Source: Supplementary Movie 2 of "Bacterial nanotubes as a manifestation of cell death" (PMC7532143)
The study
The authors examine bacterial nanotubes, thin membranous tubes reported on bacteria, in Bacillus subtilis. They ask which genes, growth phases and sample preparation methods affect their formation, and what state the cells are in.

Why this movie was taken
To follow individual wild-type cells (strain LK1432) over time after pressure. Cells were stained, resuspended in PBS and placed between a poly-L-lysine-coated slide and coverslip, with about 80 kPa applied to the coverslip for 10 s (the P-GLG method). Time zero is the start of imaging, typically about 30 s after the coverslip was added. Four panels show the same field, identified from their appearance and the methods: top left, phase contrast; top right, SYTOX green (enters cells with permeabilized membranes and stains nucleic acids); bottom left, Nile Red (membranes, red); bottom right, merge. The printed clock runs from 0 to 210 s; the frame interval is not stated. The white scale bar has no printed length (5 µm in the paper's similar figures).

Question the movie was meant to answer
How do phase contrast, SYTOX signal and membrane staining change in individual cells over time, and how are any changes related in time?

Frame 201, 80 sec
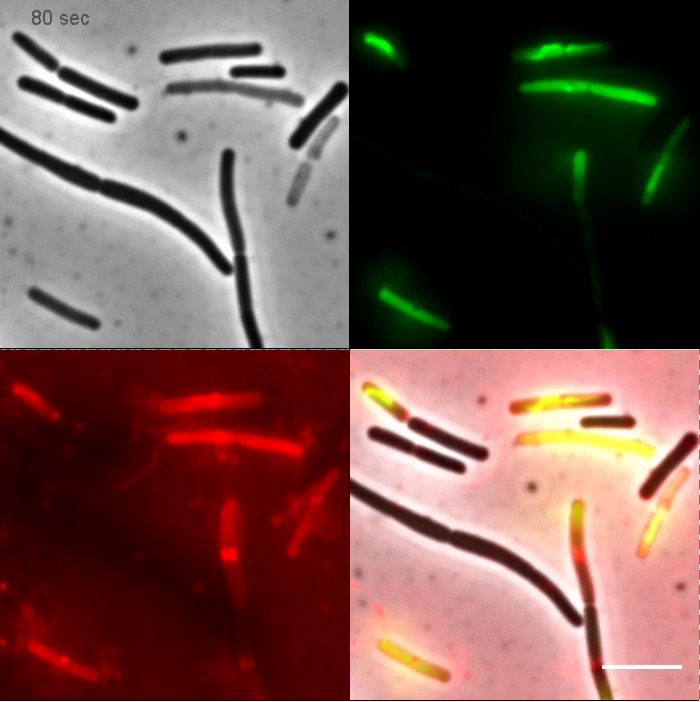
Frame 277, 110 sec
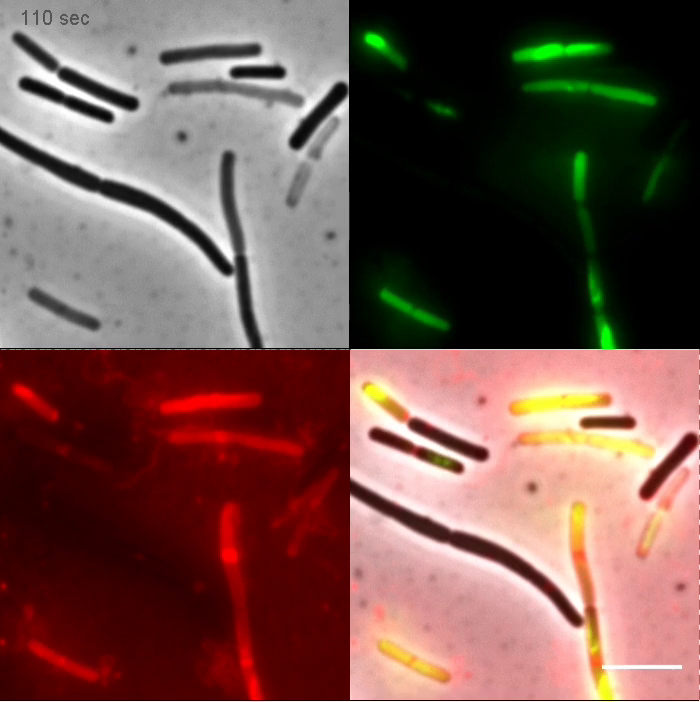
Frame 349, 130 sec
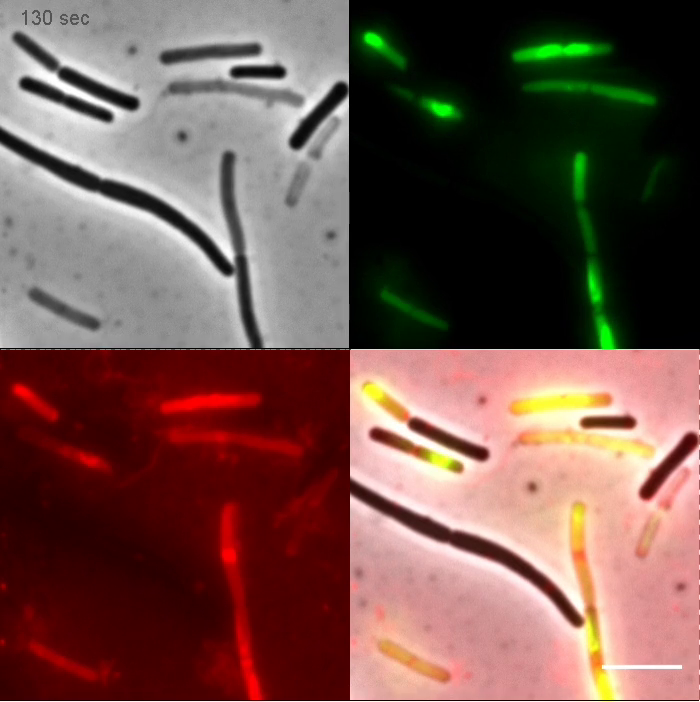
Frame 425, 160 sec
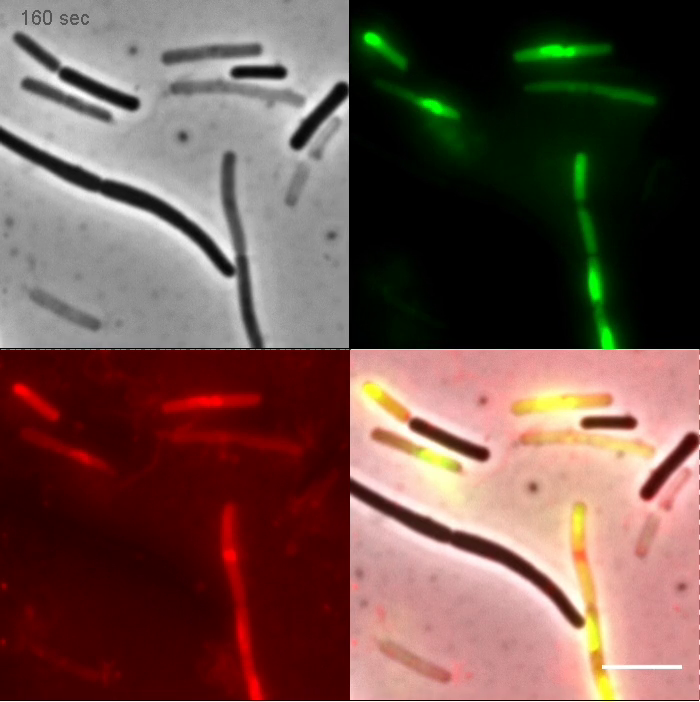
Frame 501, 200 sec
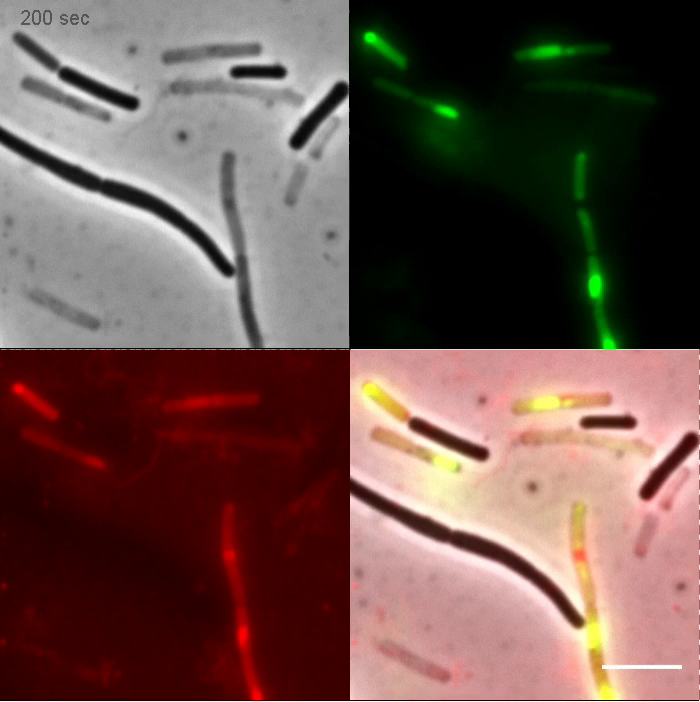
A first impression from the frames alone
A long Nile Red thread appears more than a minute after the nearest chain lysed, lengthens and is joined by a second looped strand. Frames: no thread is visible at 60 s. One is present at 70 s and longer at 80 s, a second ending in a loop is seen by 90 s, and traces persist late. Inference: tubes can come from a dead cell with little turgor, or from the freshly leaking rod nearby. If from the dead chain, growth must come from residual flow, membrane tension, adhesion to the poly-lysine surface or lipid release, not from an active process. Movement of an existing thread into focus is possible.

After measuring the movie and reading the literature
Thread grows from an already leaking cell
In one movie of squashed Bacillus subtilis, a thin membrane thread appears at the end of a cell that had been letting in a death dye for about a minute; the paper's own diagram of this movie already marks it as a nanotube starting at 70 s.

This is one thread in one movie, and neither its source cell nor the force behind it can be tested directly: there is no z-stack and no label that tells the cells apart.

The thread is real. The movie holds 22 images at 10 s spacing. Contrast along its path is near zero up to 60 s and 16-20 grey levels at 70 s, against a background scatter near 1.2. A change of focus is unlikely to explain this: 28 fixed membrane spots did not brighten as a group in the same step (median ratio 0.95), although phase sharpness did fall by about 15%.

In projection the thread meets the left pole of the chain. None of 45 paths toward the neighbouring rod shows a link, though glow from two bright cells could hide a faint one, and that rod had started to leak only 10 s earlier.

Two parts of the first description need correcting. Growth is one extension, from 53 to 69 pixels between 70 and 80 s, with a sideways swing, and then slight shortening to about 60. And the looped strand at 90 s does not join the thread; it leads to the membrane cloud at the upper rod.

The premise of a spent cell is too strong. The end bearing the thread filled with SYTOX between 0 and 20 s, a delay of 60-70 s, and at 60 s the left cell kept about 82% of its starting phase contrast. It was permeable to dye but still packed. Residual pressure is a reasonable inference, no more. Both chain cells lost density in a step at 80-90 s, but a freshly lysing chain changed almost as much in that interval, and the fall in SYTOX was shared by an unconnected dead cell. Neither proves a second breach.

A delay of a minute is not the rule here: it holds for 1 of the 3 nanotube starts that the authors mark in this movie. It is also not new. Their key marks this very pole at 70 s, and their kinetics figure shows a tube 110 s after faint SYTOX entry and a window reaching about 1.1 min. The text says tubes form when cells are dying or even after death and proposes pressure release. Another supplementary figure shows tubes lengthening and later shortening.

The other two movies lack SYTOX and are too coarse to test the delay. What is left as new is small: this tube's delay, its swing and the separate loop.

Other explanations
1. The thread comes from the upper rod, SYTOX positive from 60 s, and only touches the chain pole. For: timing; that pole sheds a membrane cloud; the gap is blurred. Against: no path to the rod exceeds 0.5. About 15%.

2. An existing or detached tube moved into view or focus. For: the tip swings; phase sharpness fell 15% at that step; Supplementary Fig. 15 shows torn tubes moving. Against: fixed spots do not brighten, and the proximal half stays put for 130 s. About 9%.

3. Compression, bleaching or display artefact. Against: contrast 13-20 against null SD near 1.2, in images from 70 to 200 s. Below 1%.

4. Active growth by a living cell. Against: no SYTOX-negative cell is seen at its base. About 1%.

Pressure, tension, adhesion to poly-lysine and flow cannot be separated.

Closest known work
PMC7532143 (opened): nearest, the source. Same event marked in Supplementary Fig. 5; Fig. 3a shows a longer delay. Left over: this tube's 60-70 s lag, its swing, and the separate loop.

PMC5589764 (opened, passages): B. subtilis membrane protrudes through endolysin-made wall holes and cells become ghosts. Same: membrane leaves through wall gaps in dying cells. Differs: vesicles and blebs, phage endolysin.

PMC7176660 (abstract only): LytB/LytC enzymes help nanotube extrusion; differs in reading it as donor activity.

PMC4834629 (abstract only): explosive lysis makes vesicles in Pseudomonas.

PMC9720944 (opened; no match for nanotube, tubular, dying or dead).

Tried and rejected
SYTOX fall as proof of release: the chain's left cell falls from 201 to 142 between 70 and 90 s, but an unconnected dead cell falls too (111 to 74), so it is not specific; up to 15% of chain pixels were saturated.

Phase step at 80-90 s as proof of a second breach: +13 and +14 in the chain, where other steps are at most about 6. But the vertical chain shows +12 in the same interval and four other dead or dying segments +5 to +7 or less, so it is only suggestive.

Focus jump: phase sharpness fell 15% at 60-70 s, but fixed Nile Red spots did not brighten.

Chain membrane budget: near 250 of 255, not measurable.

Movie 3: structures beside an already grey cell at 3 min go with cell-wide grey bars that come and go, probably drifting ghosts; its clear long tube comes from a still dark cell with no SYTOX record. Movie 1: threads accumulate between 7 and 25 min, source and lag not assignable.

